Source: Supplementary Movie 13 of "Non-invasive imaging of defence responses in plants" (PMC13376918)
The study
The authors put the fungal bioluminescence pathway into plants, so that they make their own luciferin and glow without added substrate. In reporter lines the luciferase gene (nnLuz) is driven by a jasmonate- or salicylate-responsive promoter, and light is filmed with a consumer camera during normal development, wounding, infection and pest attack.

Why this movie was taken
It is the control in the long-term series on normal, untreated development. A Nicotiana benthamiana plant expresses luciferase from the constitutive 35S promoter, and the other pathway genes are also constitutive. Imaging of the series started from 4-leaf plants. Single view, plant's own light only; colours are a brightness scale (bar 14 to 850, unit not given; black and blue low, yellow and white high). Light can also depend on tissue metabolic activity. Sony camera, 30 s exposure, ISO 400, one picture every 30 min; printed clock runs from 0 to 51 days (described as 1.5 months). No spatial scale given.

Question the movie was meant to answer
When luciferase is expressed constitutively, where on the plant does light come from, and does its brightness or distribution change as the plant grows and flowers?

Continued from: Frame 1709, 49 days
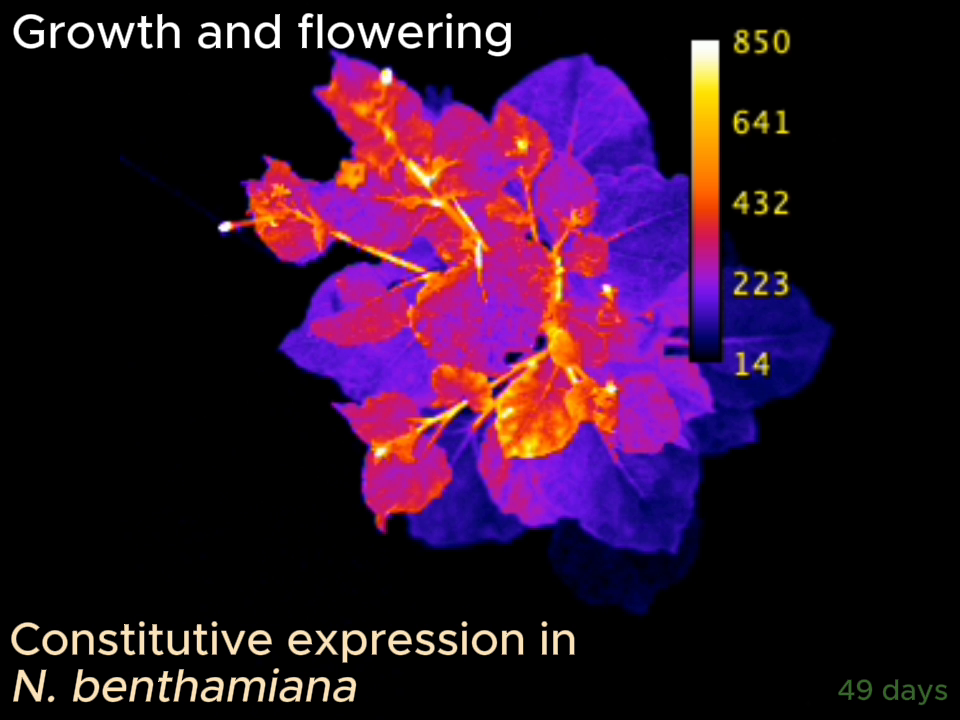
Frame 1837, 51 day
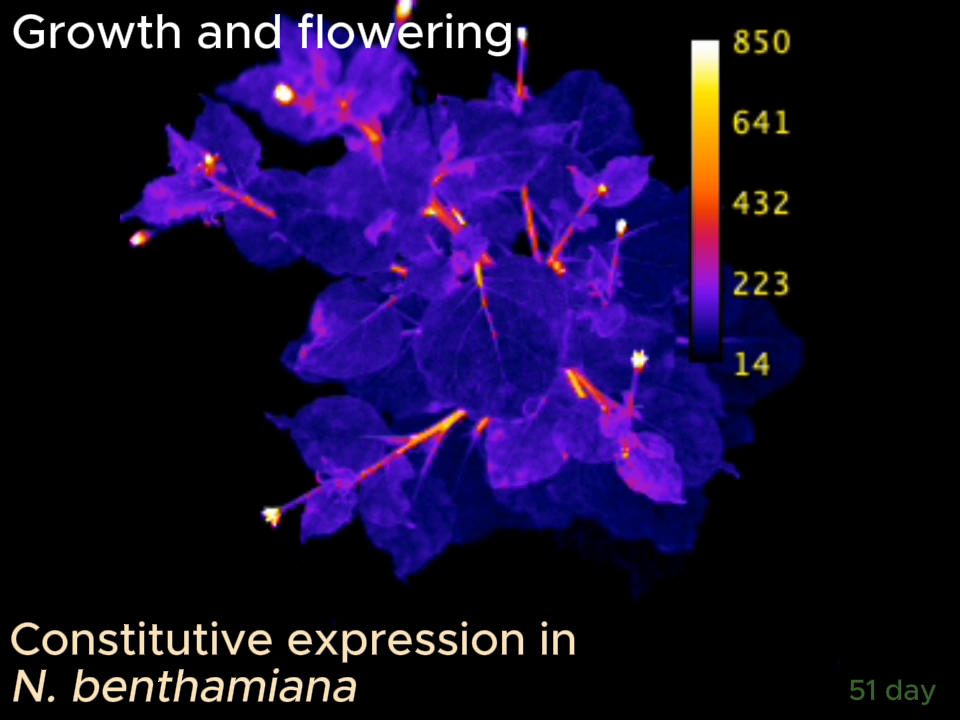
The plant turns down light in its leaves over several daily cycles while reproductive shoots keep growing and glowing. After day 49 the leaves still peak three more times, but each peak is lower: the brightest leaf tissue goes from about 490 to 450, 380 and 350, and a large central blade from about 335 to 285, 230 and 155, ending below 100. The printed clock stays at 51 while these cycles continue, so more than two days pass under that label. The loss suggests less precursor or energy, perhaps as flowers draw on leaves; water shortage or changed conditions could also explain it.

Several flower tubes lengthen with saturated tips, so the leaf decline is not a camera-wide loss. The third bud opens near a leaf low, stays spread at about 450-500 through the leaf peak, folds compact and bright as leaves dim, spreads again at only about 150, and closes bright once more. Corolla light therefore runs nearly opposite to leaf light, and reversible petal folding explains this better than withering. Two other flowers are only beginning to part their lobes and are still saturated.

Constitutive expression therefore does not give constant light: growth, flowering and metabolic swings pattern it strongly, so hormone-reporter changes must be judged against this baseline.

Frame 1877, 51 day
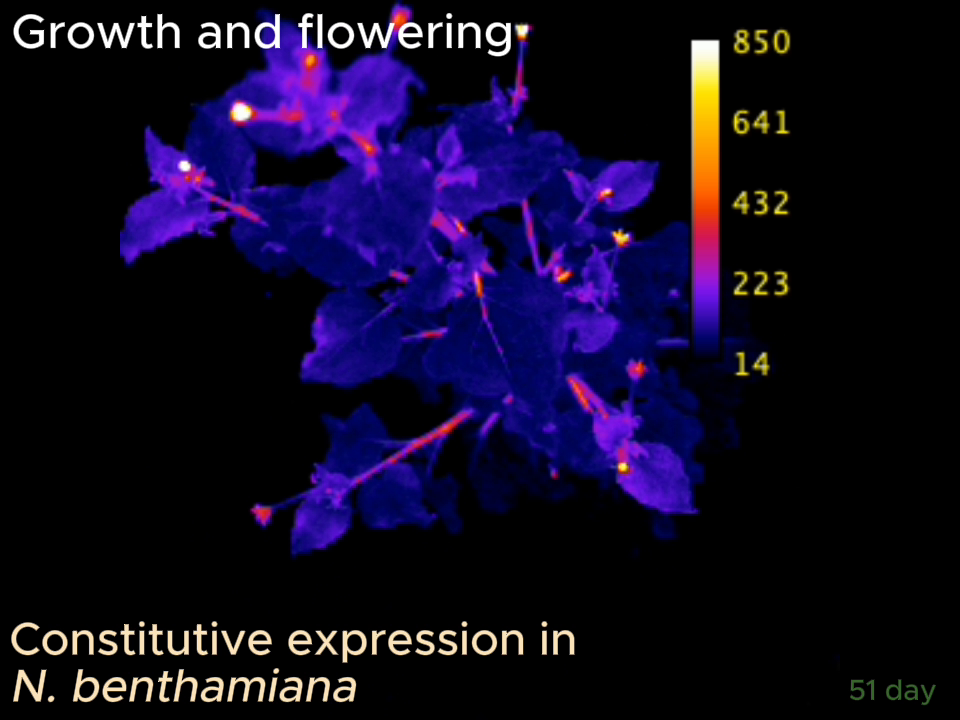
The plant is probably running short of water again while its flowers keep opening and closing on schedule. Young leaves rise through one more weak daily peak, the youngest to about 300-400, then fall to 100-250. As they fade, the large central blade narrows, dropping from about 110 to 70, and the lower blades droop and become ragged, much as on day 37, probably as turgor is lost. Stems and petioles also dim, but one flower tip stays saturated, so this is not a camera-wide loss.

Three flowers open, close and reopen in near synchrony, probably under clock control as in *Nicotiana attenuata* (PMC13017589). They open at the leaf low, stay open through the leaf peak, close as the leaves dim and reopen at the next low. Petal and leaf rhythms therefore keep a fixed phase relation, and the second opening comes on time although the leaves are wilting.

The lower two drop to about 450-700 when spread, saturate when compact, then reopen near 370-400. The third stays near saturation while first spread and dips only slightly, to about 780, at its second opening. A dimmer second opening also occurred in earlier flowers, so corolla ageing can explain it without invoking the leaf decline.

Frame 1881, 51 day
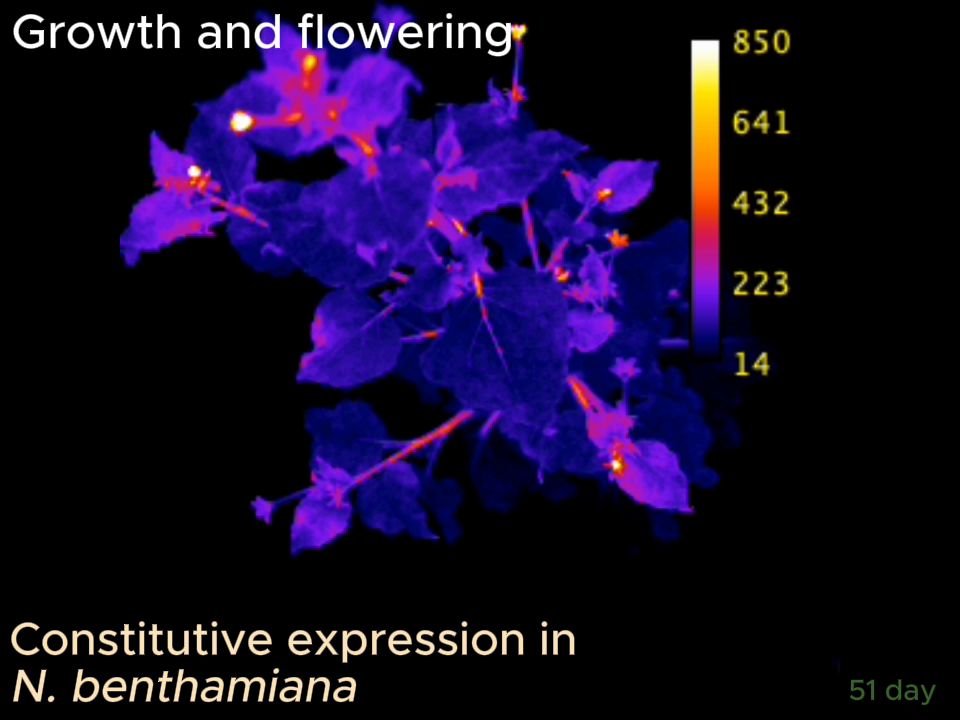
The plant's leaves are brightening again and probably regaining some turgor, while its open flowers spread and fade. Only about three hours pass in this step. The large central blade broadens, and a crumpled lower blade begins to fill out, consistent with rehydration. Light recovers modestly: the central blade goes from about 70 to 85, most younger leaves from about 100-200 to 150-250, and the upper young shoot gains most, with parts near 300. The regular daily rise is due at just this phase, so the brightening alone does not prove rehydration; the returning leaf shape is the better evidence. On day 38 shape and light also recovered together at this phase. Watering is not shown.

The lower two flowers stay open as stars but fall from about 370-390 to 230-250 as the leaves brighten. This is the usual opening phase, when spreading petals dim against rising leaves, and ageing probably adds to it, as in the first flower. The flower on the right opens wider and dims from about 780 to 460, while two other floral tips remain saturated.

Even with constitutive expression, organ age, petal position, water status and time of day still shape the glow.

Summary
The plant makes hispidin from caffeic acid and malonyl-CoA, hydroxylates it to luciferin using NADPH and oxygen, and oxidises that with 35S-driven nnLuz. Light should therefore report metabolic supply as well as expression, though this movie measures neither. Glow is present from day 0, just after a blank first picture, and peaks near 180 by day 7. Throughout, light rises and falls about once per printed day, with about 52 peaks in all, most 1.2 to 1.7 times the following low. By day 21 the crown and petioles (about 300-800) outshine expanding blades (35-80). Upper blades step up around day 26. The axis lengthens from about day 34, probably bolting. Leaf peaks then weaken and the lowest leaf crumples on day 37; its shape and the shoot's light recover within hours as day 38 begins, probably with rehydration. The first flower opens late on day 45. Young leaves still peak at 350-550 on day 49, then decline over successive cycles. The clock stops at 51 while more than three further cycles pass; leaves dim, droop and partly recover while flowers open, close and fade.

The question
The movie answers this in large part. Light comes from all visible shoot organs, but unevenly: the crown, stems, petioles, young leaves and buds are brightest, and old blades dimmest. Brightness and distribution both change: with organ age, with a daily rhythm present from the vegetative stage to flowering, and with probable water stress. The day-21 frame shows a bright crown and petioles, day 38 brighter young blades and a nearly dark lowest leaf, day 49 bright side shoots and buds, and the final label dim leaves beside saturated flower tips. Constitutive expression therefore does not give constant light, and any two moments must be compared at the same daily phase. The movie cannot say why: one plant, overlapping tissue, saturation and no measure of luciferase, luciferin, lighting or watering leave 35S activity, thickness and metabolism unseparated. Roots are not visible.

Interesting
1. Whole-shoot light cycles about every 1.04 printed days with no visible change of period at flowering. Confidence in the rhythm is high, in its cause low: precursor supply, redox state, 35S activity or leaf angle could cycle, driven by a clock or by room light. In duckweed another luciferase under 35S is also rhythmic (PMC12235419). Image in constant dim light, feed caffeic acid or luciferin, and measure nnLuz protein over a day.

2. Corollas open near the leaf low, stay spread and dim through the leaf peak, and fold compact and bright as leaves fade; each flower also tends to be dimmer at later openings. Petal packing could explain the reversible part and ageing the decline, but petal metabolism could run opposite to the leaves. I am fairly confident of the pattern, less so of the cause. Integrate light per whole flower from several angles, with luciferin assays.

3. Leaf peaks weaken before drooping, and light rises beyond the usual daily swing as shape returns on day 38; a second droop ends the movie. Glow may track water status through precursor or energy supply. Confidence is moderate for day 38 and low for the end, where the daily rise is due anyway. Log soil moisture, and withhold and restore water at fixed times of day.

